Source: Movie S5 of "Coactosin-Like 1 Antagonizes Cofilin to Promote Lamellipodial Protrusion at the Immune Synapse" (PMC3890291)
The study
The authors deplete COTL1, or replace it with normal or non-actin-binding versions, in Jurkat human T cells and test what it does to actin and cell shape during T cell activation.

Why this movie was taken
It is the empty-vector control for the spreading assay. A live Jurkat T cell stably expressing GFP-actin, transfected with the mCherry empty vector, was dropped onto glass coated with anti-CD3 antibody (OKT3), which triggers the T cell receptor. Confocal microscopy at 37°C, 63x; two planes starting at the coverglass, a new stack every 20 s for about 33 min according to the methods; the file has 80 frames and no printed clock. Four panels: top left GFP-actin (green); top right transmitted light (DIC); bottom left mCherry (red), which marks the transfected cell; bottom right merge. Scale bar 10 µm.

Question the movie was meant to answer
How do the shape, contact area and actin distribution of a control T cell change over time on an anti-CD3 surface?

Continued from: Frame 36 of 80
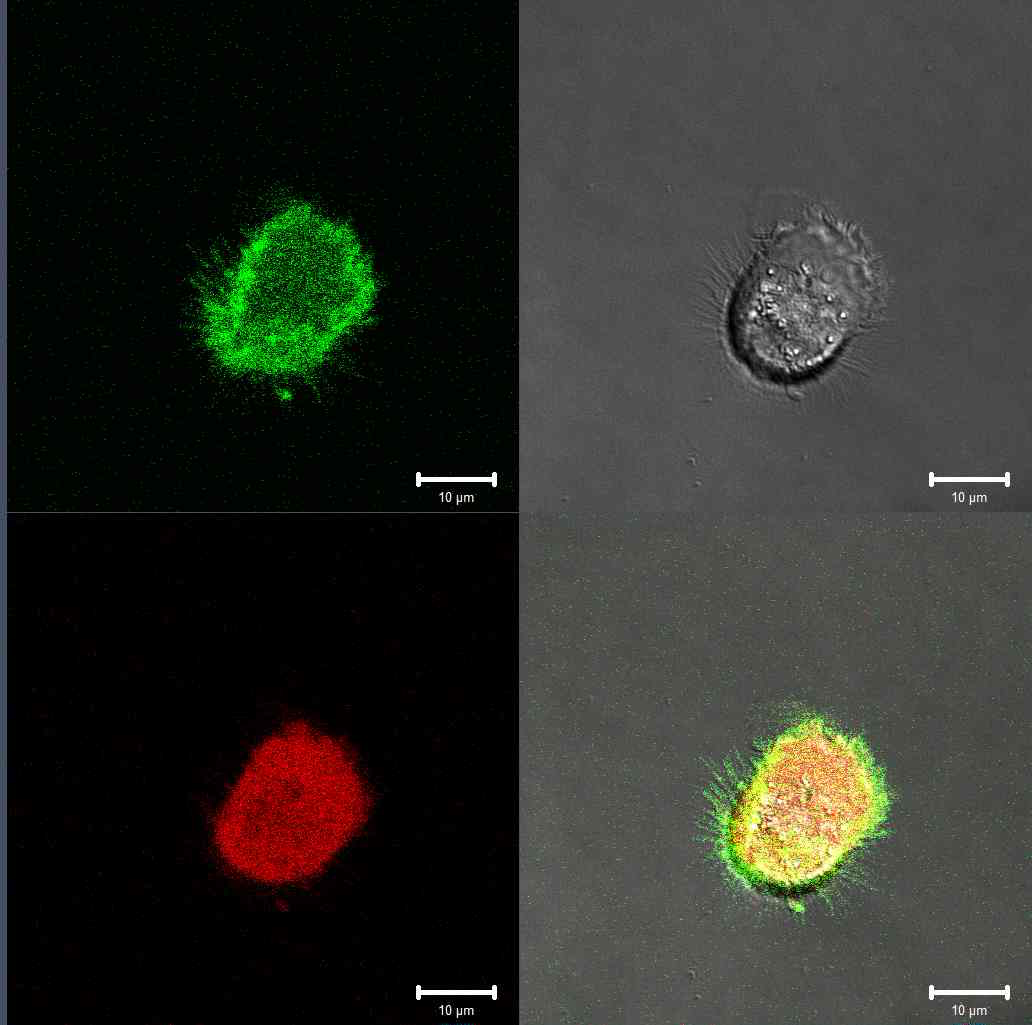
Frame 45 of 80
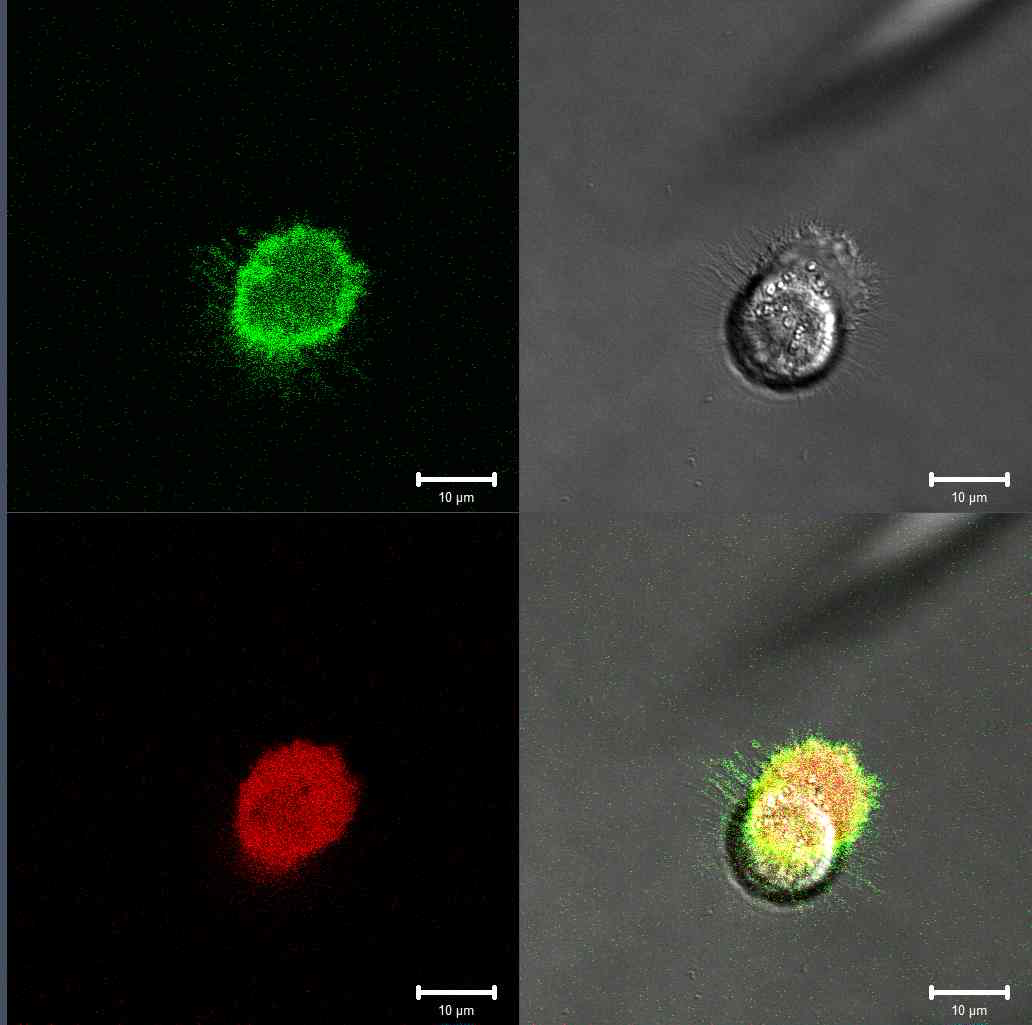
The T cell is peeling its contact off the glass one flank after another while its body rounds up. The footprint shrinks from about 22 by 22 to 17 by 17 µm over 180 s, losing area at about half the pace of the previous interval. The left margin goes first, drawing in about 2.5 µm within 40 s and then slowing; the right margin recedes steadily, and in the last 80 s the upper margin gives way too, by about 2 µm. The body passes from an oval to a steep-edged near-sphere about 15 µm across in DIC, overhanging the lower-left edge of the contact, with a ruffled skirt left only on the upper-right flank. Cortical tension, probably from myosin II, now seems to outweigh adhesion.

GFP-actin fibres on the left stay extended from near the old margin as the edge recedes, further supporting anchored retraction fibres. The knob below the cell draws out into a thin fibre and fades, perhaps as its link detaches or thins.

The upper veil gains a GFP-actin rim after 20 s, then its smooth outline wrinkles and sinks back into the margin over about 80 s. In blebs of other cells, an actin cortex re-forms under the membrane and draws it back over 1–2 min (PMC4632591), so a bleb is now the likelier reading, although a thin sheet is not excluded. The actin ring becomes thinner and more continuous around a centre still dimmer, so polarised actin organisation survives contraction and the earlier patchiness was temporary.

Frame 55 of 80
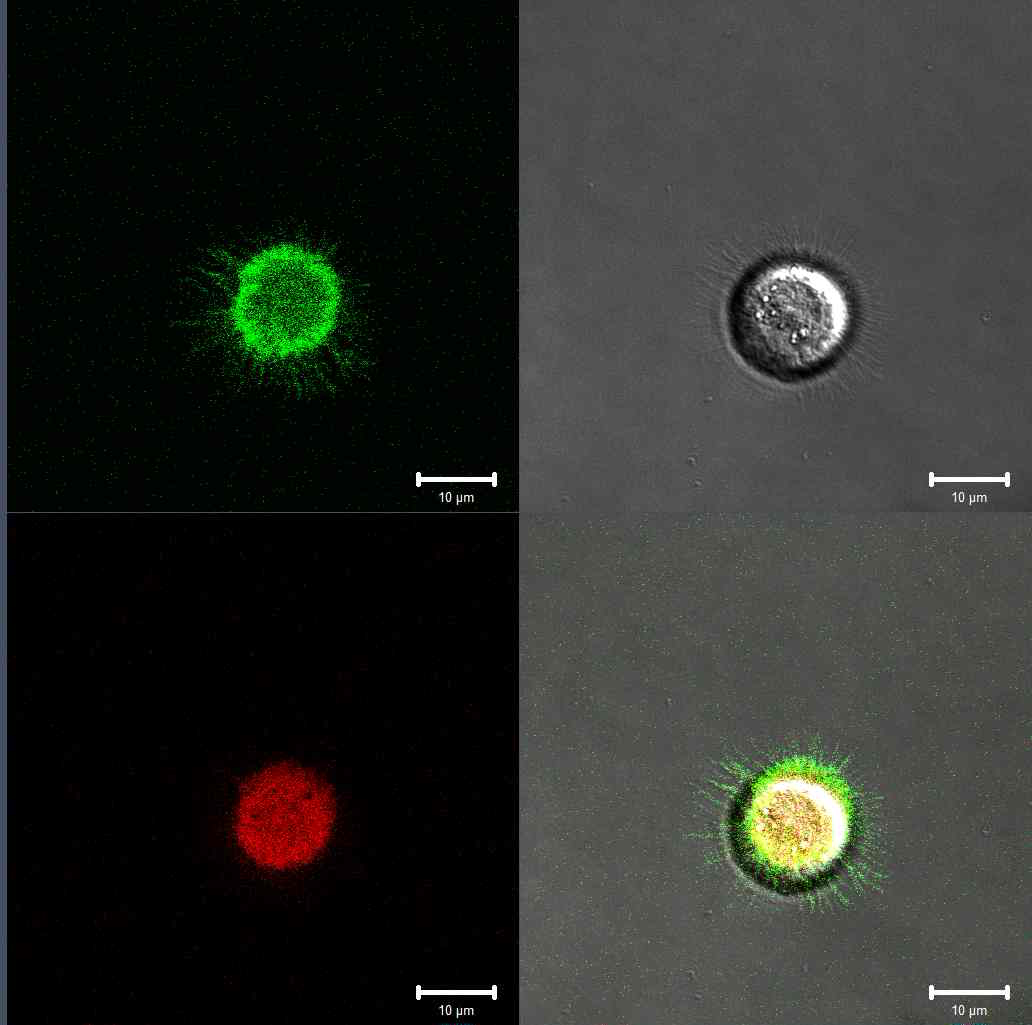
The T cell pulls in most of its remaining spread contact and re-centres it under a rounded body. Over 200 s the footprint shrinks from about 17 by 17 to 14 µm across, mostly in the first 100 s. The upper and right withdrawal that had just begun now dominates: the lower-left margin holds almost still, while the formerly spread upper-right flank draws in by about 3 µm. Its ruffled skirt disappears, and the body shifts about 2 µm toward the contact. Tension between body and remaining adhesion, probably from cortical myosin II, could pull both into line.

GFP-actin fibres now radiate all round. On the newly withdrawn right flank, tips lie close to the former margin, again favouring anchored retraction fibres. They contain little mCherry, as expected of thin, actin-rich processes.

A GFP-actin ring persists around a dimmer centre that mCherry fills. As the cell is spherical again, ordinary cortex cut by the optical section could contribute, so the ring alone no longer proves synapse-like organisation.

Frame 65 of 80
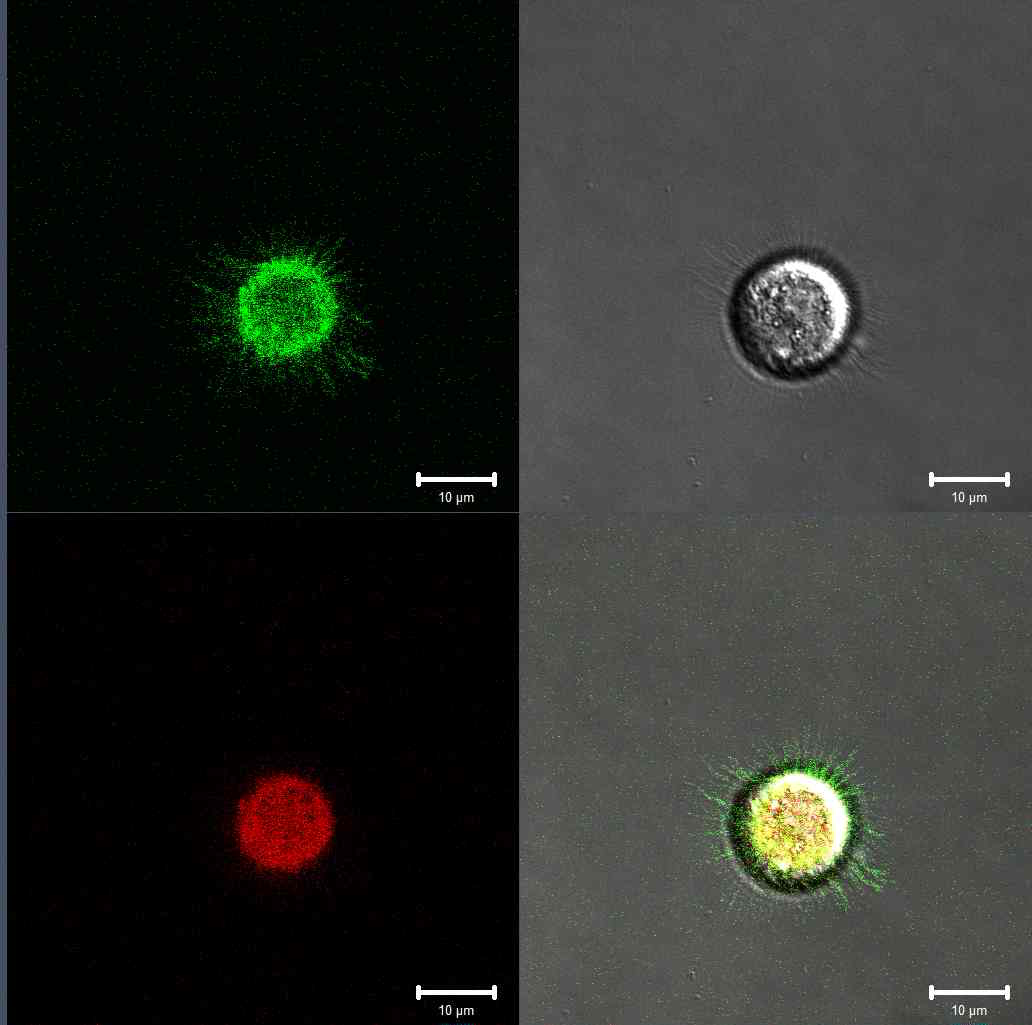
The T cell draws in a little more of its contact, then holds as a rounded cell on a smaller patch. The upper margin retreats about 1.5 µm, mostly within about 80 s mid-interval, while the lower margin barely moves. The footprint, still about 14–15 µm long at the start, becomes a near-circle about 13 µm across and then keeps its size for the last 60 s or so. The body hardly shifts, so the contact is moving under it. Cortical tension, probably myosin II-driven, now seems briefly balanced by remaining adhesion.

At the upper margin, GFP-actin fibres keep tips near their earlier reach as their bases recede, further supporting anchored retraction fibres. Those at the lower right persist beside a stationary margin, so the tethers are probably stable and may help hold the cell.

The upper GFP-actin band thins as that flank withdraws, leaving a more even ring, still compatible with ordinary cortex. Small spots exclude mCherry inside the contact, probably vesicles or other organelles near the glass.

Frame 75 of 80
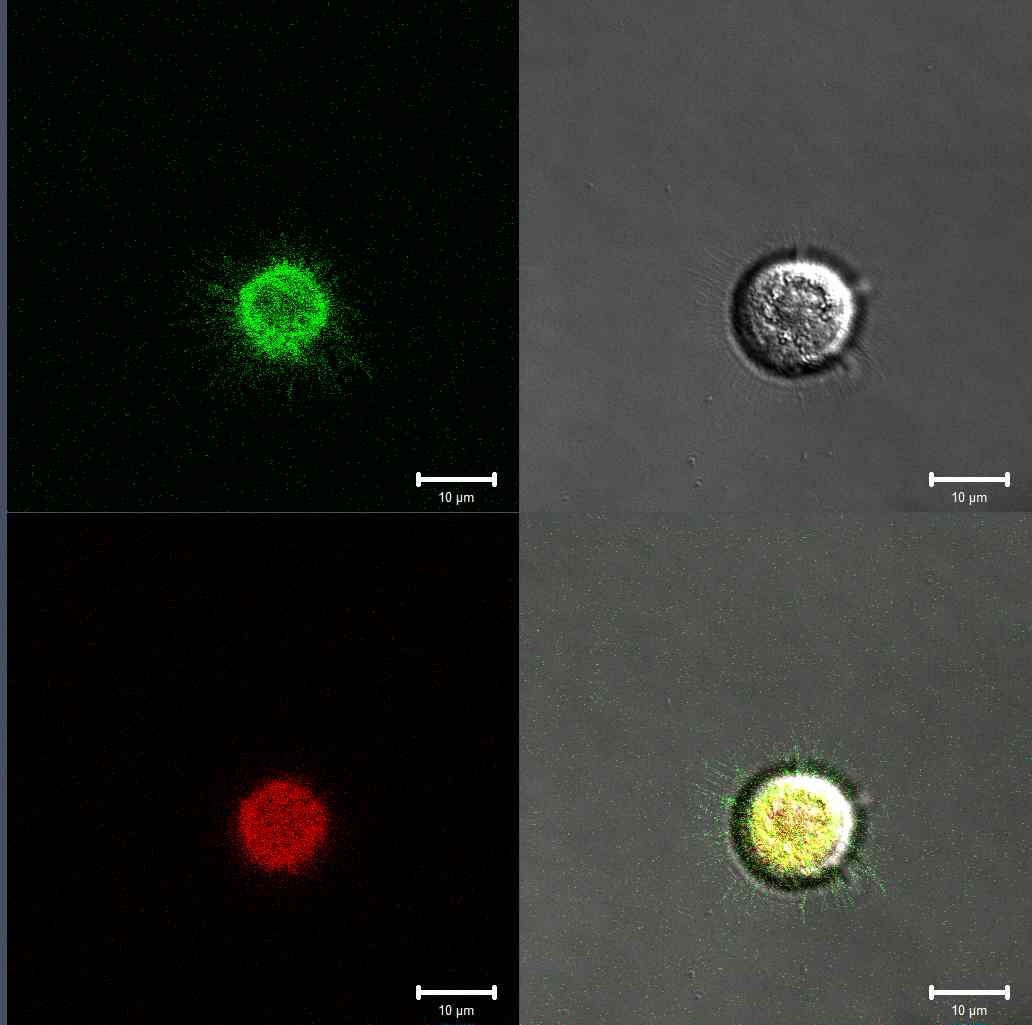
The T cell keeps a rounded body, but its contact starts to shrink again after the brief pause. Over 200 s the footprint slips gradually from about 13 by 13 to 12 by 12 µm, most at the right and upper right, where the margin recedes about 1 µm, while the left hardly moves. The body hardly changes, so residual cortical tension is probably still peeling the contact's edge.

At the lower right, beside the stable tethers, the cell pushes out a short, shape-changing process. It is plain in DIC by 20 s, branches into several stubs by 60 s, becomes a rod 4–5 µm long by 100 s, and is mostly withdrawn by 140 s. GFP-actin and mCherry there both rise well above their starting levels at 60–100 s and then fall, so the process contains cytoplasm as well as actin, perhaps a bleb or a small ruffle that forms and retracts. At the end a faint knob stands at the upper right and a new pale bulge is starting at the lower right.

Afterwards the lower-right fibres are fainter than before the process formed, by about a third, so some tethers are probably thinning or detaching. Others, especially on the left, fade less. The GFP-actin ring also persists, still compatible with ordinary cortex.

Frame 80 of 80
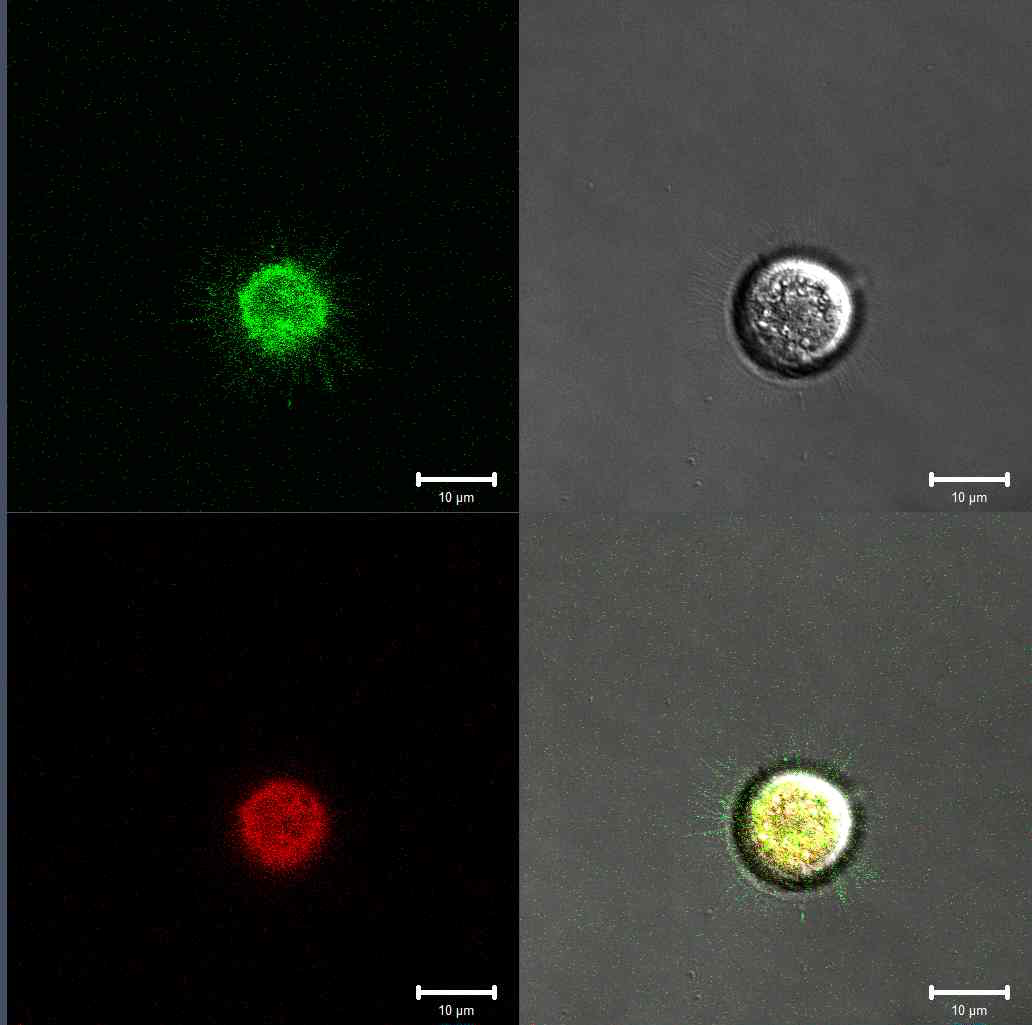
The T cell ends the movie rounded and nearly stationary on a small contact, while its surface stays active. Over 100 s the footprint remains about 11.5 by 12 µm, with any further loss close to measurement error, so cortical tension and residual adhesion are probably near balance.

At the lower right, a rounded protrusion swells in DIC over 20–40 s, shrinks by 60 s and is gone by the end. It has no matching GFP-actin or mCherry bulge near the glass. It is therefore probably a bleb above the optical section, although a small ruffle remains possible. The upper-right knob also fades.

GFP-actin fibres still radiate all round, and those on the left keep their reach. Fibres at the lower right remain too but are no brighter than at the last look, so partial thinning or loss of those tethers still seems likely. The actin ring is patchier but still compatible with ordinary cortex.

Overall, this control cell spreads to nearly 30 µm within minutes, briefly holds a peripheral actin ring, then withdraws over many minutes. One cell cannot show how typical the withdrawal is.

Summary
Anti-CD3 triggers the T cell receptor; in T cells generally, the signal activates Rac, WAVE2 and Arp2/3 (PMC12185546), and branched actin drives the edge outward. At 20 s per frame the movie lasts about 26 min. The methods' 33 min matches the 100 frames of the paper's other spreading movies, so this file probably just stops earlier.

The cell first touches down as a sphere on a contact of about 9 by 12 µm. It reaches 19 µm by 40 s and 28 by 25 µm by 2 min, while GFP-actin forms a peripheral ring around a dim centre. From about 3 to 7 min it holds 28–29 µm; its margin keeps remodelling without net gain, and the body flattens. By 10 min it is contracting and has actin-rich fibres. The fastest withdrawal comes at 10–12 min along the lower margin; then the left, and from about 13.5 min the upper and right flanks, peel in turn. The contact reaches about 14 µm by 18 min and about 12 µm at the end, under a re-rounded 15 µm body. Actomyosin tension exceeding edge assembly and adhesion probably drives this; no frame shows myosin.

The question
This cell spreads rapidly, plateaus, then reverses. Its contact area rises from roughly 60–110 µm² (frame 1, depending on where the edge is drawn) to 560–600 µm² (frames 10–13), then falls to about 100 µm² (frame 80). Its shape goes from sphere to lobed skirt, flattened disc (frames 11–21), uneven outline (frame 31) and sphere again (frame 55). GFP-actin moves from diffuse (frame 1) to a ring (frames 5–31), then a smaller rim with radiating fibres (frames 55–80).

The movie answers clearly for this cell and partly for control cells generally, since it is one cell. In Movie S7, two knockdown cells given back normal COTL1 also spread and then withdraw, their combined area falling from about 790 to 335 µm² with fibres left around them, so reversal is not peculiar to this cell. The cells in Movies S6 (knockdown) and S8 (non-binding COTL1) never exceed about 190 µm², but these are single examples. Late rings could be ordinary cortex, the dim centre may hide formin-made arcs that GFP-actin labels poorly (PMC5560663), and this movie alone does not test COTL1.

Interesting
1. The cell abandons nearly all its spread area while still on OKT3, one flank at a time. Signalling may fade, as when cytotoxic T cells shed activated receptors (PMC7614748), or myosin tension may overcome local adhesion; phototoxicity is possible. The reversal is certain, its cause unknown. Test it with unilluminated cells fixed at matched times, a calcium or ZAP-70 reporter, and blebbistatin.

2. Fibres keep their tips near former margins: on the left, from 9 min to the end, their outer limit stays within about 1 µm while the edge recedes more than 5 µm. They are probably retraction fibres anchored to OKT3, perhaps retaining receptors. I am fairly confident of anchoring, not of receptor content. Test with labelled CD3 or OKT3, TIRF and laser cutting.

3. The actin ring stays about 3 µm wide from 3 to 7 min while the margin advances and retreats. Flow speed and filament lifetime may set its width. The width is clear; the mechanism is a guess. Test with actin speckle imaging or FRAP, and Arp2/3 inhibition or jasplakinolide.

